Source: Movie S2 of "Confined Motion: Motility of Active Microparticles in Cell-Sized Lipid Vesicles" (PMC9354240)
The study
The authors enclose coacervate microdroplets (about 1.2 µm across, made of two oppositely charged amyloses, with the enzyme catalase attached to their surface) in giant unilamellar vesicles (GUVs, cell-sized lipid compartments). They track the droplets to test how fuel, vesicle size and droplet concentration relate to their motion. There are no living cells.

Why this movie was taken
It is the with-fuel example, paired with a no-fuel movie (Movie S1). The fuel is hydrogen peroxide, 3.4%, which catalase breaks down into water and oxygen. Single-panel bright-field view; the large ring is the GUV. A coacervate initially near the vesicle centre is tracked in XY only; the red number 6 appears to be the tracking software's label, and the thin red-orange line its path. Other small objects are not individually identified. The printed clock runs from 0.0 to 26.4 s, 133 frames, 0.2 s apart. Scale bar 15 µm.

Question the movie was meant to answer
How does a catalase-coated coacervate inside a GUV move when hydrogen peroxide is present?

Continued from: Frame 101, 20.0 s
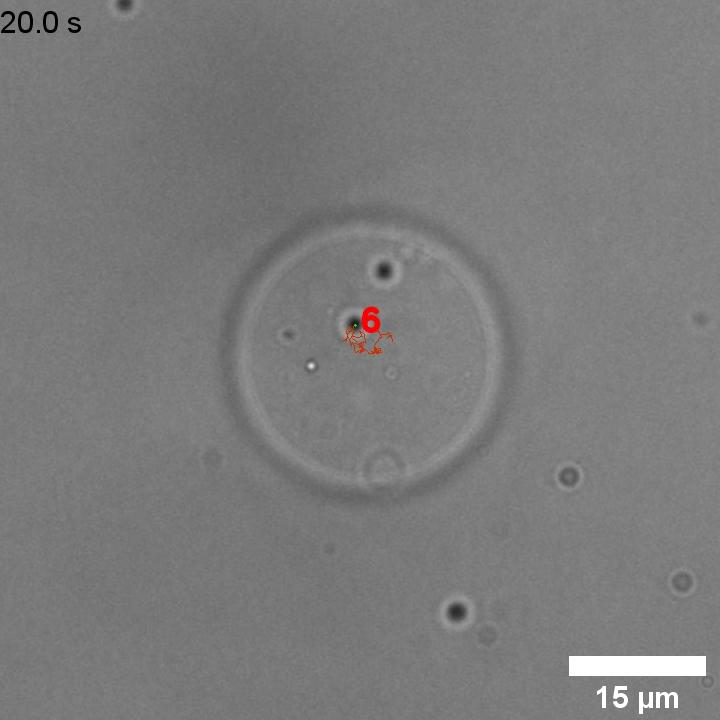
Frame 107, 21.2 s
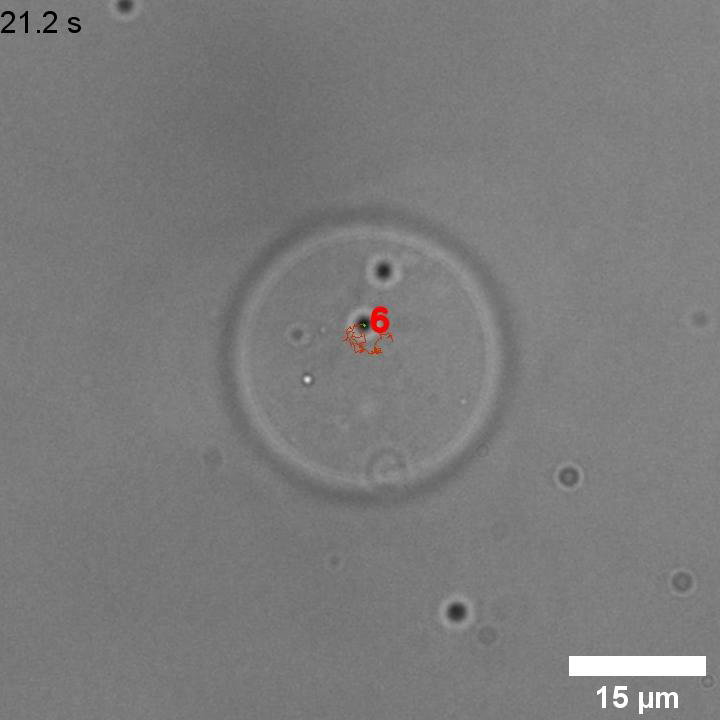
The coacervate turns back toward its start again, mostly in one kick rather than a sustained run. It barely moves at first, slips about 0.4 µm outward by 20.4 s, creeps back, then shifts roughly 0.7–0.8 µm the other way between 20.6 and 20.8 s before slowing. Diffusion should produce a step that long about once in six to ten frames. The net move is about 1 µm in 1.2 s, against 1.3 µm expected, and the droplet is now about 3.0 µm from its origin, where diffusion would typically give about 5.4 µm.

The main kick need not be self-propulsion: the bright and grey bodies move broadly the same way at that moment while the fixed dark body stays put. A brief flow inside the vesicle could carry all three, but both small bodies reverse in the next 0.2 s while the coacervate does not. Coincident thermal steps therefore remain possible, and a lasting current is unlikely.

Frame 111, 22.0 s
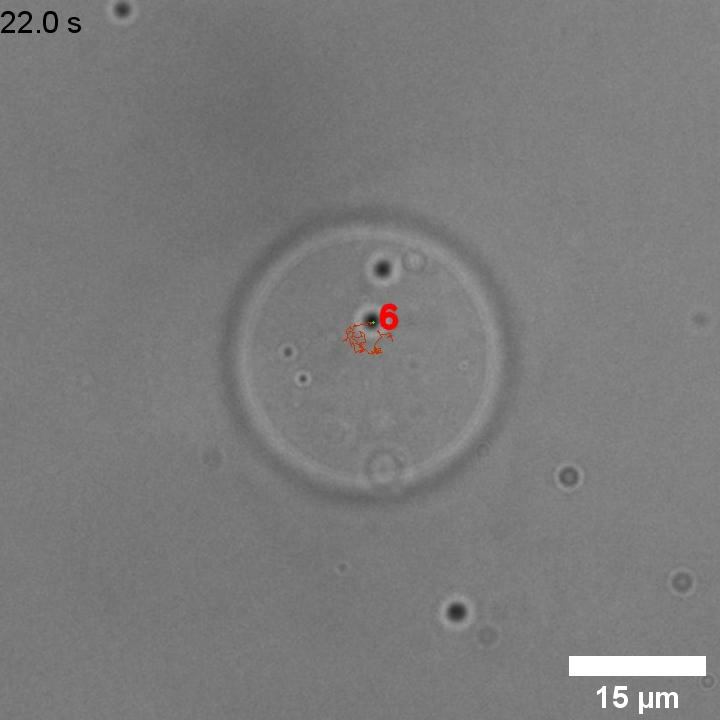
The coacervate keeps drifting in much the same direction, but only as far as thermal motion would carry it. It steps about 0.6 µm in the first 0.2 s, slows, nearly stalls by 21.8 s, then adds about 0.35 µm. Its net move of about 1 µm in 0.8 s matches diffusion, and it is now roughly 2.4 µm from its start, against a typical 5.5 µm. The fading steps do not suggest a steady catalytic push, though a weak one could be hidden.

The grey body moves about 2 µm broadly the opposite way and sharpens, while the bright body switches to dark with little sideways travel. This gives no support for one current carrying all three, and both bodies are probably changing height.

Near the membrane, beside the fixed dark body, a pale rounded body becomes visible by 21.8 s. Its low contrast and lack of clear growth suggest a particle or small vesicle entering focus rather than an oxygen bubble, though its identity is unknown.

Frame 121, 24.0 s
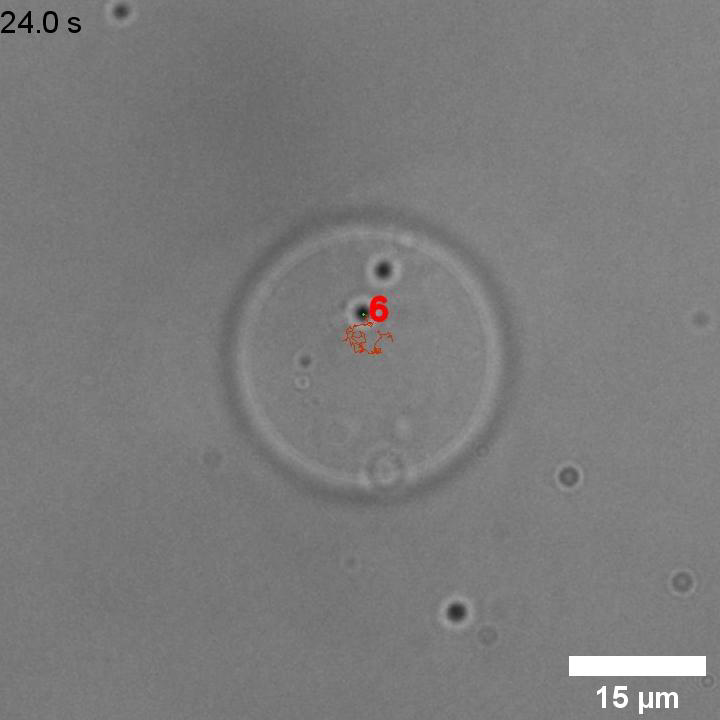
The coacervate turns toward the nearer side of the vesicle but gains no sustained run. It slips back about 0.4 µm by 22.4 s, moves sideways by about 0.8 µm and slows, then undoes most of that sideways move in one 0.7 µm step by 23.2 s. Two outward shifts of roughly 0.6 µm follow, separated by a lull. Its net move is about 1.3 µm in 2 s, against 1.6 µm expected from diffusion, leaving it about 3.7 µm from its start, where diffusion would typically give 5.7 µm. The visible wall is still about 9 µm away.

The two small bodies close from about 3.4 to 1.6 µm, then part to roughly 2.3 µm as one turns pale and the other blurs. They probably pass at different heights, without binding. The grey one shares the coacervate's last heading, but its partner does not, so a common current remains unsupported.

The pale body sharpens, shifts nearly 2 µm to the rim and fades without growing, strengthening the reading of a particle or small vesicle crossing focus rather than a bubble.

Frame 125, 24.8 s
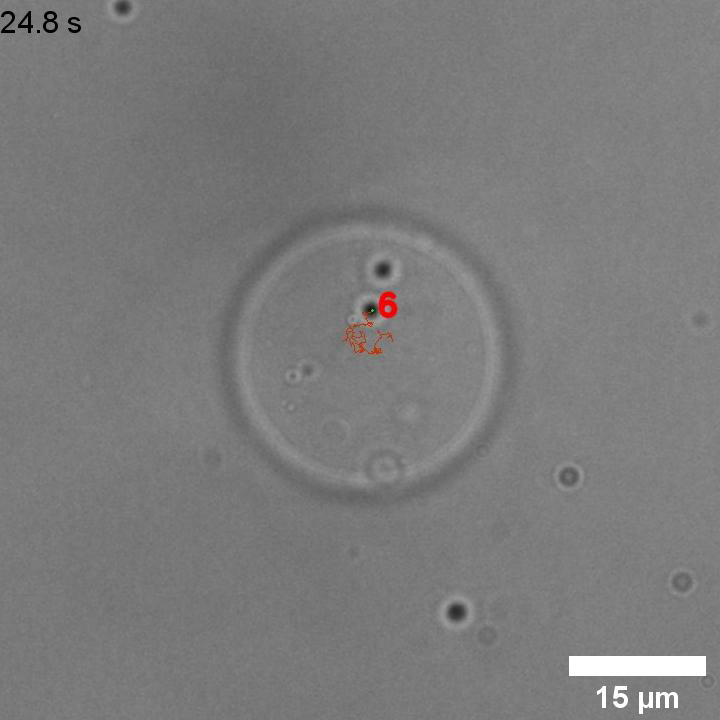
The coacervate moves sideways in its most recent run, but the distance is thermal in size and a local flow may have helped. It moves only about 0.3 µm by 24.2 s, then takes three roughly aligned steps of about 0.4 µm each. Its net move of about 1 µm in 0.8 s matches diffusion, leaving it roughly 3.2 µm from its start, against a typical 5.8 µm.

A small pale body sharpens beside it by 24.2 s and, from 24.4 s, follows about 2.1 µm behind. A faint body at the nearby rim also slides about 2 µm along the membrane the same way, while the fixed body stays put. Local flow could carry all three, though coincidence remains possible. The pale follower does not visibly grow, so is probably a particle rather than an oxygen bubble.

Farther away, the two small bodies pass within about 1 µm, then part as the pale one jumps opposite to the coacervate. Any shared flow is therefore not vesicle-wide, and the pair has not bound.

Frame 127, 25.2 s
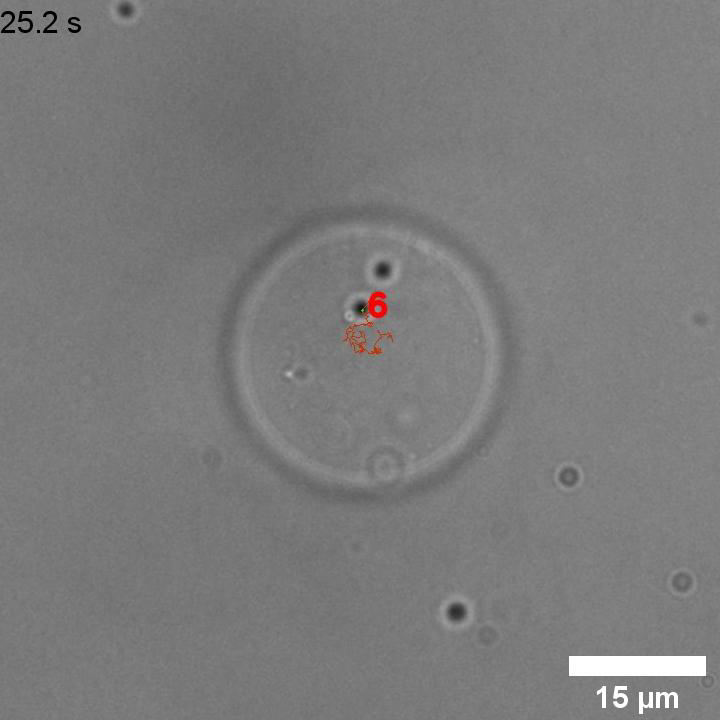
The coacervate reverses its last run, so neither a lasting catalytic push nor a steady local flow was carrying it. It retraces its heading in two similar steps of roughly 0.5 µm, giving about 1 µm net in 0.4 s. Diffusion would typically give 0.75 µm, and should exceed this roughly one time in seven.

The reversal brings the droplet toward the pale body that had been following it; their projected separation falls from about 2.2 to 1.4 µm. The pale body is indistinct at 25.0 s, then sharpens without clear growth, so a particle changing height remains likelier than a bubble, and contact is unproven. The rim body only jitters back and forth, further weakening the shared-flow idea.

At 25.0 s the tracker's mark falls between the coacervate and the fixed dark body, about 1.7 µm off the droplet, before returning. That spike in the path is a tracking error, not a burst of propulsion, and would inflate measured speed.

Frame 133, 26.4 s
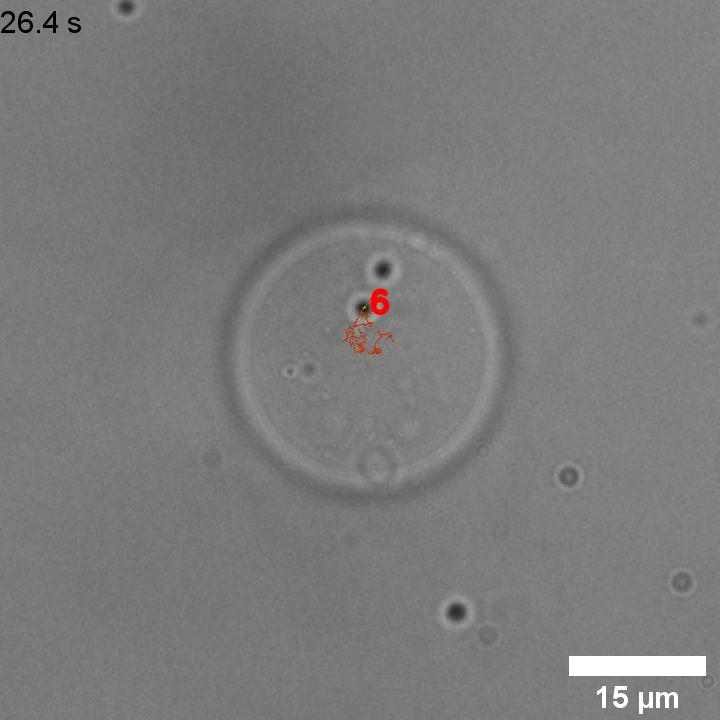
The coacervate ends in a third hover, with thermal jitter but no sustained propulsion. It stays within a patch about 0.7 µm wide and finishes only about 0.2–0.3 µm from where it was 1.2 s earlier, against 1.3 µm expected from diffusion. Chance, or drag near a surface, could explain this. From 25.4 to 25.8 s, the tracker's mark slips as much as 2 µm off the droplet, adding another false spike to the path.

The pale body is again visible about 1.4 µm away at 26.0 s but is no longer seen there by 26.4 s, so it shows no lasting attachment. The two small bodies farther away stay about 2.2–2.4 µm apart after 25.4 s, too briefly to establish a link.

Over 26.4 s the droplet has moved about 4 µm from its start, against a typical 6 µm, without reaching the visible wall. Peroxide therefore does not produce obvious directed swimming here; any weaker enhancement needs many clean tracks compared with no-fuel controls.

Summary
This synthetic cell is a lipid vesicle about 28 µm across that holds catalase-coated amylose droplets. Peroxide probably crosses the membrane, and catalase could convert it to water and oxygen. If that reaction were uneven around a droplet, it could add a push to thermal jostling, but the reaction itself is not visible.

The tracked coacervate wandered from 0 to 4.4 s, hovered until 7.6 s, then drifted and doubled back by 11.2 s. It hovered again until 14.6 s, reached 5.4 µm from its start at 18.2 s, and was back within 2.4 µm by 22.0 s. After further turns it hovered from 25.2 to 26.4 s. Its net displacement is about 4 µm, against roughly 6 µm typical for diffusion in a water-like medium. It never reached the visible wall. The vesicle stayed round, without evident bubbles, and small neighbours showed no lasting attachment.

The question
With peroxide present, the coacervate moves in short steps, turns and pauses, without sustained directed swimming in this plane. Its mean-square displacement grows nearly in proportion to time from 0.2 to 4 s, and successive steps are uncorrelated, so it behaves like a random walker with an effective diffusion coefficient of about 0.2 µm²/s. That is below the water estimate, so nothing here requires propulsion.

The paired no-fuel droplet, in a vesicle of similar size, also walks randomly but more slowly, at about 0.07–0.08 µm²/s. The fuelled droplet is therefore 2.5–3 times more mobile, as enhanced diffusion would look. This is one droplet against one: the no-fuel droplet looks larger, which would explain part of the gap, and height and drag are unknown. The pair fits a fuel effect without proving it. Spikes at 25.0 and 25.4–25.8 s are tracking errors that inflate short-time speed. Many corrected tracks of size-matched droplets would isolate the effect.

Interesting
First, the coacervate alternates between hovering and wandering. From 4.4 to 7.6 s its mobility falls to about 0.07 µm²/s, close to the no-fuel droplet, and while wandering it reaches about 0.2–0.35 µm²/s. A walk of constant mobility would seldom contain so tight a hover, so the change is probably real. Drag near the lower membrane, or varying catalysis, could cause it; both are guesses. Three-dimensional tracking with and without fuel could test whether pauses depend on height or catalysis.

Second, a similar dark body nearer the membrane stays fixed throughout while the tracked droplet roams. It may be a coacervate held by the membrane, or a particle stuck to the glass outside. Immobility is clear; identity and cause are not. Labelled amylose and lipid, imaged at several depths, would locate it; changing salt or lipid charge would test electrostatic adhesion.

Third, a pale ring about 4 µm across lies against the rim and shifts roughly 2.5 µm along it by 26.4 s. It is probably a smaller vesicle sliding beside the membrane or tethered to it. The shift is fairly certain and suits diffusion at that size; attachment is a guess. Confocal imaging of labelled lipid would show any connection, and repeated tracks would separate diffusion from flow.

